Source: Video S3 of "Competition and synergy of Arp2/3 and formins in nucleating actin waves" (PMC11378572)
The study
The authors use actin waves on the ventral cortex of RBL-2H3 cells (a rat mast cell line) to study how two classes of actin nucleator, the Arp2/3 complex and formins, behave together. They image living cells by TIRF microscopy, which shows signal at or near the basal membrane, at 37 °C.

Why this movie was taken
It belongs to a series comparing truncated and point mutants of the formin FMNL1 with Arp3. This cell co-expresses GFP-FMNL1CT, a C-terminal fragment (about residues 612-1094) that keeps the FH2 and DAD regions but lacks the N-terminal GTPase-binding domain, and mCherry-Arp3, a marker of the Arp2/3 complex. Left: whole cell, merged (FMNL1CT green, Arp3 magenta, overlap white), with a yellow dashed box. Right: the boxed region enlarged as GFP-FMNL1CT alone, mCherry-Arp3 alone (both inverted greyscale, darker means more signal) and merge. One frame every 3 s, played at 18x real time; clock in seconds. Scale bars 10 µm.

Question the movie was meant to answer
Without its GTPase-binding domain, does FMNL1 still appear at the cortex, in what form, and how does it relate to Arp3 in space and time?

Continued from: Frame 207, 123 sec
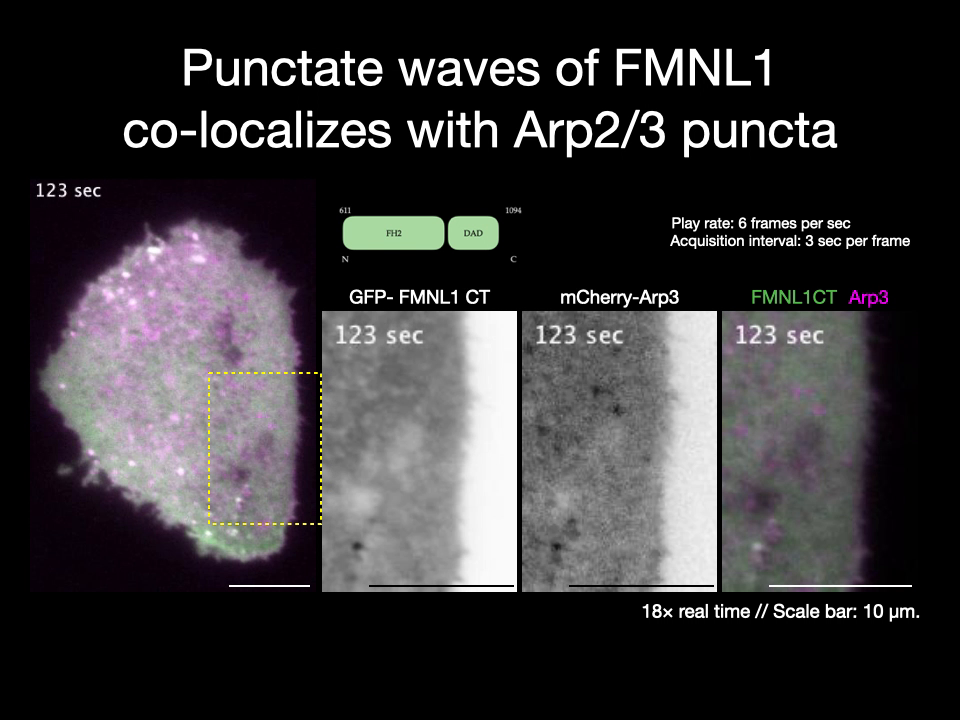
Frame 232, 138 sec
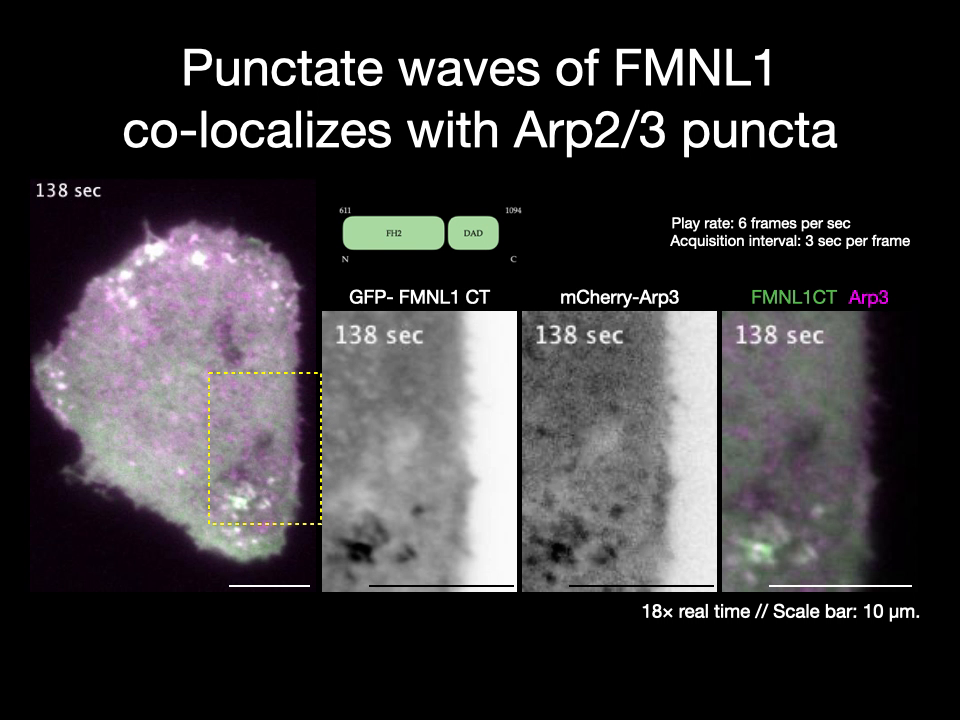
The boxed cortex leaves its rest of about a minute and fires a third round, this time 3-8 µm in from the margin. Arp3 sets it up slowly: around the lone shared punctum of 123 s, Arp3 puncta multiply from about 129 s and form a broad field by 135 s, while FMNL1CT is strong at only one of them. FMNL1CT then surges within one 3 s interval, filling the cluster's core by 138 s but only weakly marking the outlying Arp3 puncta. This is the widest Arp3 lead yet, and the abrupt entry suggests that FH2 binding waits for some threshold, perhaps of free filament ends.

Before that surge, the lateral margin near the lower tip advances by about 0.6 µm, and Arp3 lines it as a thin rim that peaks near 132-135 s with much less FMNL1CT. Protrusion there seems to be led by Arp2/3, as in lamellipodia of other cells, rather than by this fragment.

Near the upper edge, Arp3-rich puncta at 135 s likewise become shared by 138 s, while the upper cluster intensifies and shared puncta gather at the opposite tip. The steady haze argues against a focus shift. Such near-synchrony could reflect a cell-wide signal, though chance is possible.

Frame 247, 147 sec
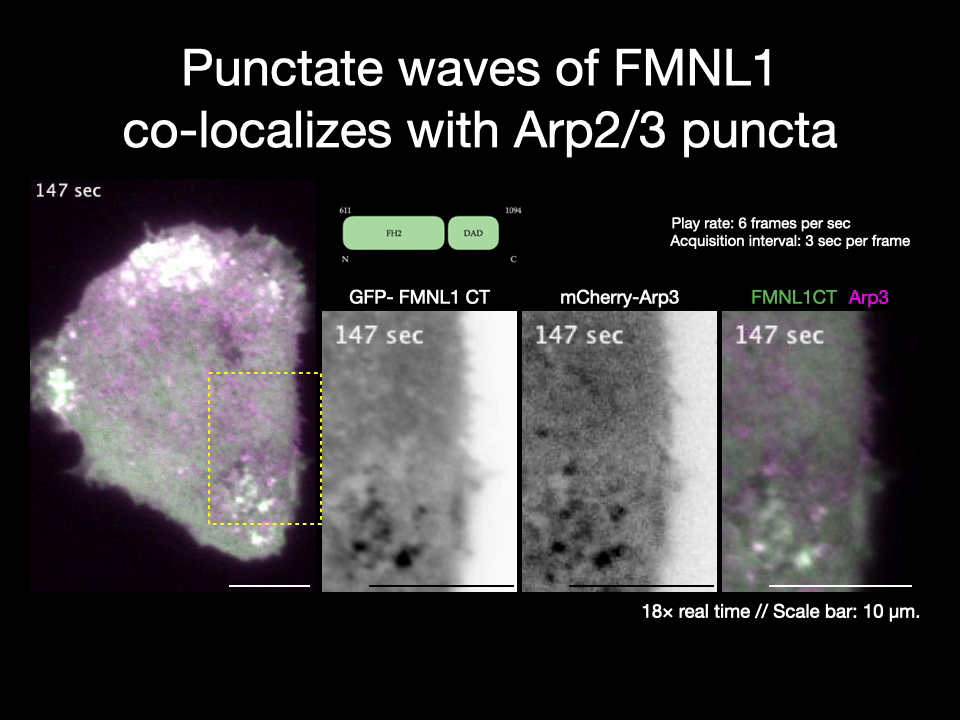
The boxed cortex spends its third round quickly, while two other zones reach their strongest assembly of the movie so far. FMNL1CT fills the boxed core to a peak at 141 s, breaks into separate puncta by 144 s and is much weaker by 147 s, so the formin dominates that core for only 6-9 s. Arp3 remains as distinct puncta, several with little FMNL1CT, again fitting formin release or capping before debranching. Meanwhile a shared punctum about 3 µm nearer the margin strengthens in place, and new shared puncta light up at the adjacent cell tip by 147 s. The pulse may be heading there, though separate ignition is possible.

Along the upper margin, scattered shared sites merge by 144 s into a zone about 10 µm wide; its signal is saturated, so it cannot show protein order. The opposite tip also builds a dense shared cluster by 144 s. The three peaks are close but staggered, suggesting that a cell-wide signal, if present, raises excitability and local conditions set timing.

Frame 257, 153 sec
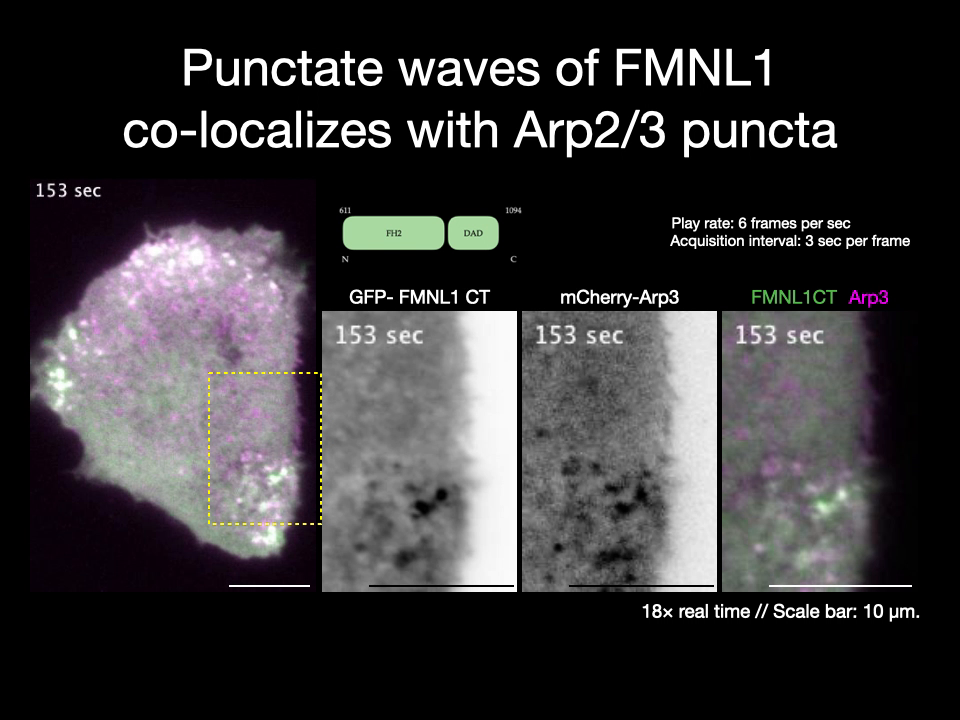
The third round in the boxed cortex does not simply end; it passes to fresh sites about 4 µm away, nearer the lateral margin. Arp3 already marked one of these at 147 s, when FMNL1CT was only a faint punctum. FMNL1CT surges there by 150 s and strengthens in place, again fitting Arp3 first. A second shared punctum closer to the edge rises in both signals together by 153 s, so its order is unresolved, while an adjacent Arp3 punctum carries little FMNL1CT.

At the older site, FMNL1CT dims sharply between 150 and 153 s, whereas Arp3 persists as an elongated cluster, consistent with formin release or capping before debranching. The adjacent cell tip also holds strong shared puncta, so the 147 s suggestion of a pulse heading there was incomplete: activity also spreads toward the lateral margin.

The upper zone breaks into scattered puncta, many Arp3-rich. The opposite tip also thins, but some puncta there remain relatively FMNL1CT-rich, suggesting that formin-first loss may not hold at every site.

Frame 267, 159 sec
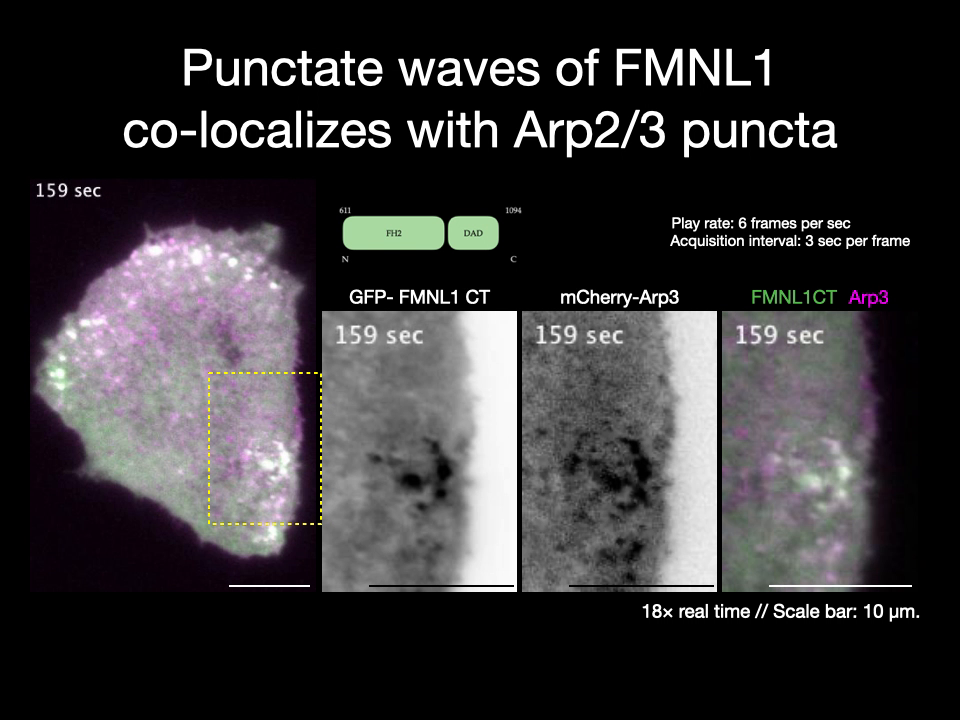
The third round in the boxed cortex keeps relaying toward the margin. Arp3 again seems to mark where FMNL1CT goes next: at 153 s it already held an inner site and one near the edge where FMNL1CT was barely above haze, and by 156 s FMNL1CT fills both. By 159 s, shared puncta merge into a short curved band along the margin, with a dense FMNL1CT punctum just inward. This order fits FH2 binding ends supplied by Arp2/3 branches.

One of the two sites bright at 153 s has already lost most of its FMNL1CT by 156 s while Arp3 stays strong, so loss and gain occur within 1–2 µm of each other. The older core likewise keeps Arp3 as its FMNL1CT nears haze. The adjacent edge edges outward by roughly 0.5 µm, perhaps pushed by new actin.

The upper zone thins to isolated shared puncta and the neighbouring tip dims. The opposite tip still holds FMNL1CT-rich puncta, sustaining that exception.

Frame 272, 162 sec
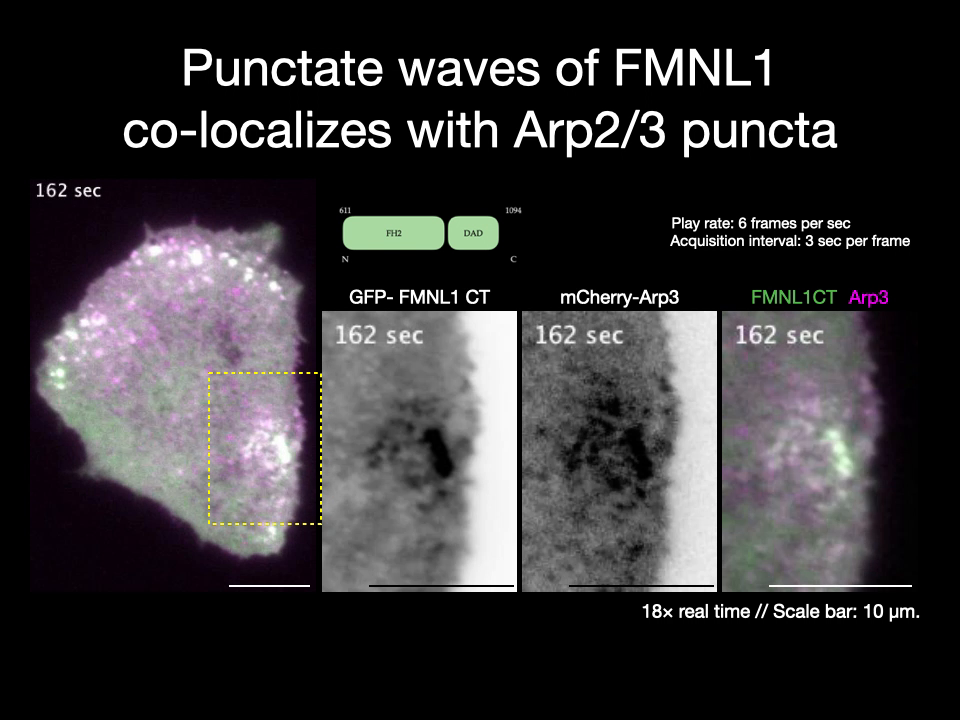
The boxed third round now concentrates FMNL1CT into one dense bar, about 3 µm long and roughly parallel to the margin. At 159 s Arp3 already traced much of this outline, while FMNL1CT was strong only in separate puncta. FMNL1CT has since filled the gaps in place, again fitting FH2 binding where branches already exist. The bar is now relatively FMNL1CT-rich, perhaps because formin loads onto many ends at once, though display saturation limits comparing amounts.

The dense FMNL1CT punctum just inward collapses in the same 3 s, leaving patchy Arp3 around it, so gain and loss again sit side by side. Arp3 also strengthens 2-4 µm away from the tip, accompanied by only faint FMNL1CT puncta, which makes that cortex a candidate for the next recruitment. Puncta nearer the tip fade, so activity appears to spread away from it.

The adjacent edge bulges slightly farther, probably pushed by new actin. Across the cell, FMNL1CT-rich puncta still persist at the opposite tip.

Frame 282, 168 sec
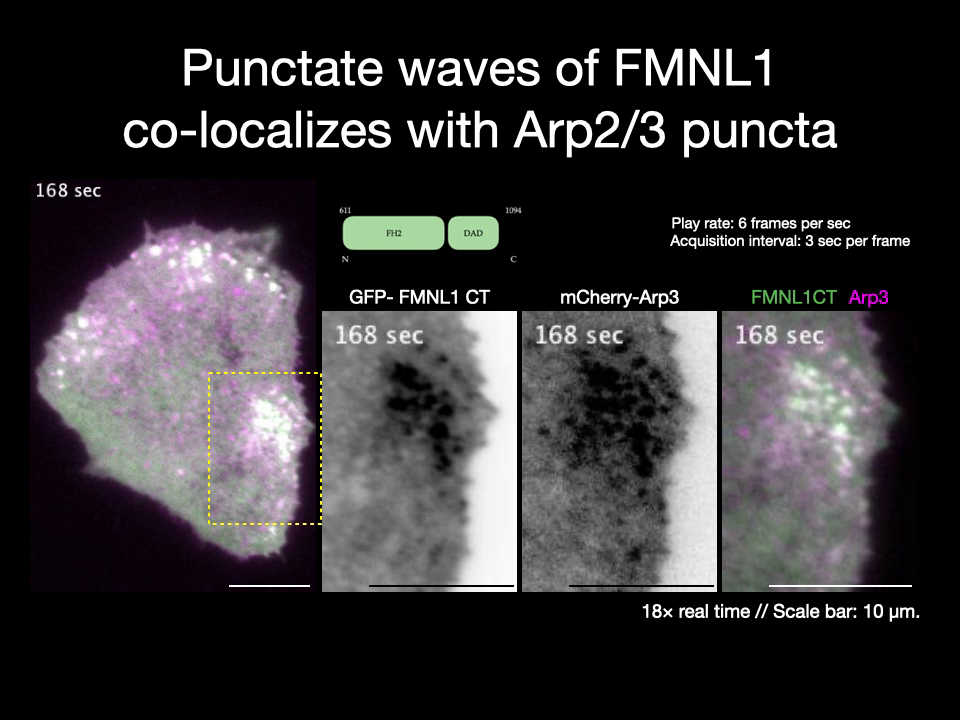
The third round now moves away from the cell tip, and FMNL1CT enters the cortex flagged at 162 s as its next likely target. Arp3 was already gathering there when FMNL1CT showed only faint puncta. By 165 s FMNL1CT fills a dense cluster of sites, and by 168 s it has switched on more of them farther along. This is a prediction met, strengthening the case that Arp2/3 branches come first and probably supply ends for FH2. Small Arp3 puncta nearer the edge still hold only weak FMNL1CT.

Behind this front, the FMNL1CT bar frays by 165 s and breaks into weaker puncta by 168 s, while Arp3 stays strong along much of it, again fitting earlier formin release.

The adjacent margin pushes out by roughly 1 µm into a pointed bulge, mostly by 165 s. Its timing and position support new actin driving protrusion, though actin itself is not labelled.

At the opposite tip, the FMNL1CT-rich puncta finally dim.

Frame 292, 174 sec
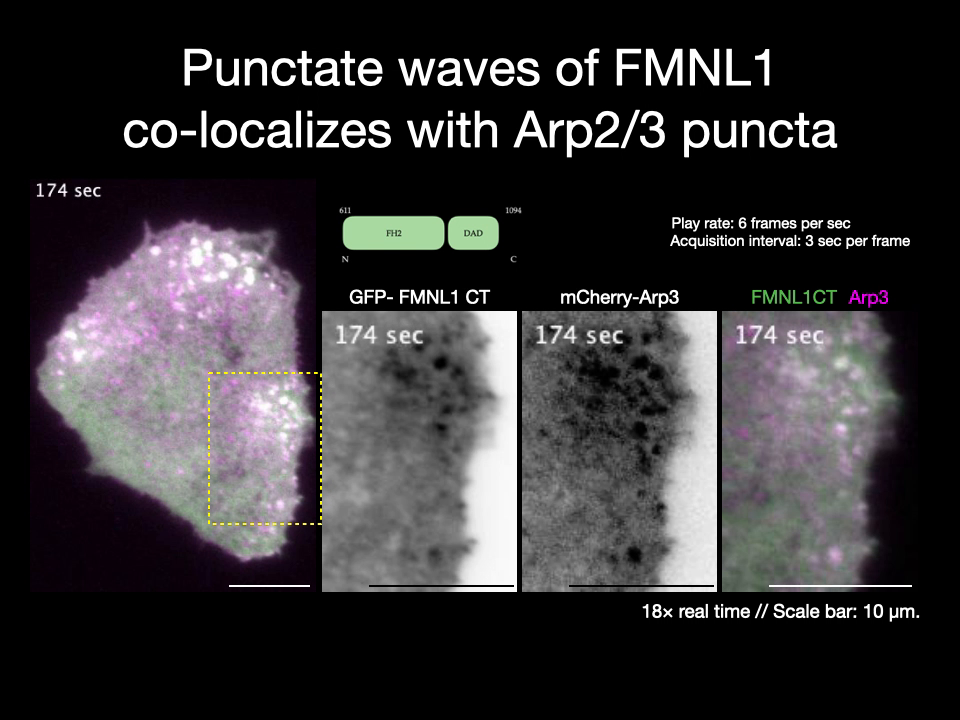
The third round in the boxed cortex takes one more step and then begins to shut down, with the formin leaving first once more. By 171 s FMNL1CT has lit further puncta up to about 2 µm beyond the 168 s front, still away from the lower tip, while it thins from the sites behind, so its total in the box holds steady as its position shifts. By 174 s FMNL1CT has dropped by about a fifth and is broken into separate puncta over haze, whereas Arp3 has not declined and still marks many of these sites. The dense wave therefore disperses rather than travelling on intact.

Activity also shifts toward the edge: one small site that held only weak FMNL1CT at 168 s is strong by 171 s and is the strongest FMNL1CT punctum at 174 s, in place and with Arp3. Its Arp3-rich neighbours recruit less. Nearer the cell tip, an Arp3 punctum intensifies with only faint FMNL1CT, so it is either an early site or one that will not recruit the fragment.

The pointed bulge broadens along the margin into a faint fringe, probably a thin protrusion or one lifted partly out of the TIRF field. Meanwhile, the upper zone re-fires, with larger shared puncta extending inward.

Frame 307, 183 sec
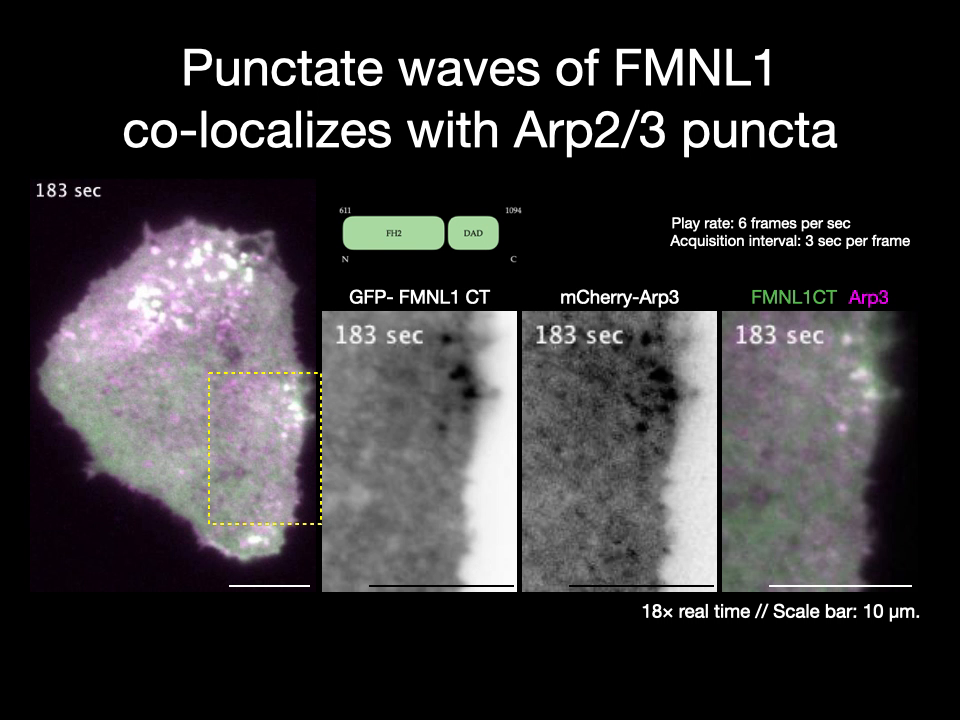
The third round in the boxed cortex contracts to the margin, while the wave machinery fires deep under the upper cell, where Arp3 again appears first. Around 6-10 µm from the edge there, Arp3-rich puncta spread from 177 to 180 s with patchy FMNL1CT. By 183 s FMNL1CT fills a dense cluster among them, again within one interval, as expected if FH2 waits for Arp2/3-made ends. Shared puncta toward the opposite tip fade meanwhile, so activity may have moved inward, though independent ignition is possible.

In the box, FMNL1CT leaves the inner sites by 180 s, with Arp3 lingering briefly. Both proteins then intensify together in a compact marginal cluster by 183 s, leaving their order unresolved. The Arp3 punctum near the cell tip fades without strong FMNL1CT, so it was a non-recruiting site, although shared puncta do ignite closer to the tip.

The fringe beside the bulge withdraws, leaving a short spike next to the surviving cluster, probably because actin support has narrowed.

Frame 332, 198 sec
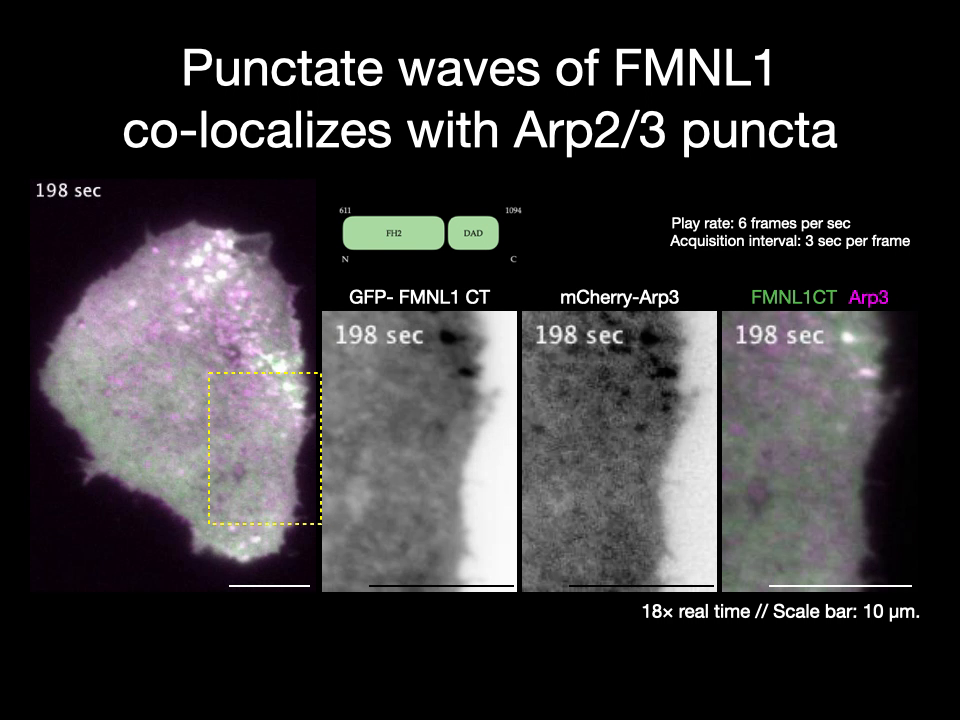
The third round now leaves the boxed cortex by relaying along the margin, away from the lower cell tip. The marginal cluster loses FMNL1CT site by site: the part nearest the edge drains from 186 s and is near haze by 195 s, while a neighbouring site stays strong until 195 s and only then dims. A punctum 2-3 µm farther along, weak in FMNL1CT at 183 s, strengthens in place and is dense by 192 s, with Arp3 rising alongside, so its order is unresolved. Just past the box, shared puncta ignite by 195 s and fill a dense cluster by 198 s. The stepwise order and short distances favour spread to neighbouring cortex over independent ignition. Arp3-rich puncta also build up just inward of the new cluster with little FMNL1CT, so they may recruit it next or stay without it.

Behind this front, Arp3 at the drained marginal site is almost undiminished through 195 s, again fitting formin release or capping before debranching.

The deep upper cluster stays dense at 186 s, then largely collapses by 192 s, leaving scattered Arp3-rich puncta. Shared puncta persist nearer the upper edge, so shutdown there is local.

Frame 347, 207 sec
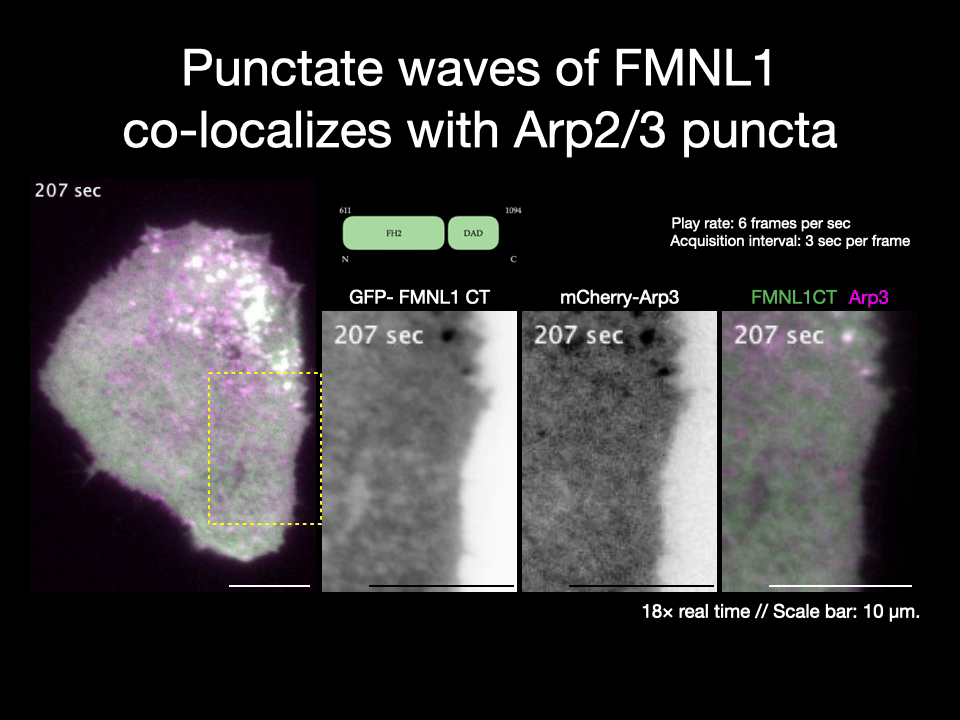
The cortex beyond the box fires strongly while the box and lower tip shut down. A field of Arp3-rich puncta lay a few micrometres inward from the upper lateral margin at 198 s, with little FMNL1CT. FMNL1CT appears at several of these sites by 201 s, then fills an elongated shared cluster by 204 s that enlarges to about 6 µm long by 207 s. This fits FH2 binding ends made by Arp2/3. Part of the Arp3 field raised at 198 s therefore recruits the fragment, but puncta just inward of the older marginal cluster stay mostly Arp3-rich. The new core is saturated, so its protein ratio cannot be judged. Because it lies several micrometres from that older cluster, continued spread and separate ignition both remain possible.

In the box, one marginal site loses most of its FMNL1CT by 204–207 s while Arp3 is still distinct, again suggesting earlier formin release. Another keeps both proteins. The cluster just past the box thins but retains FMNL1CT-rich signal, a second exception to formin-first loss.

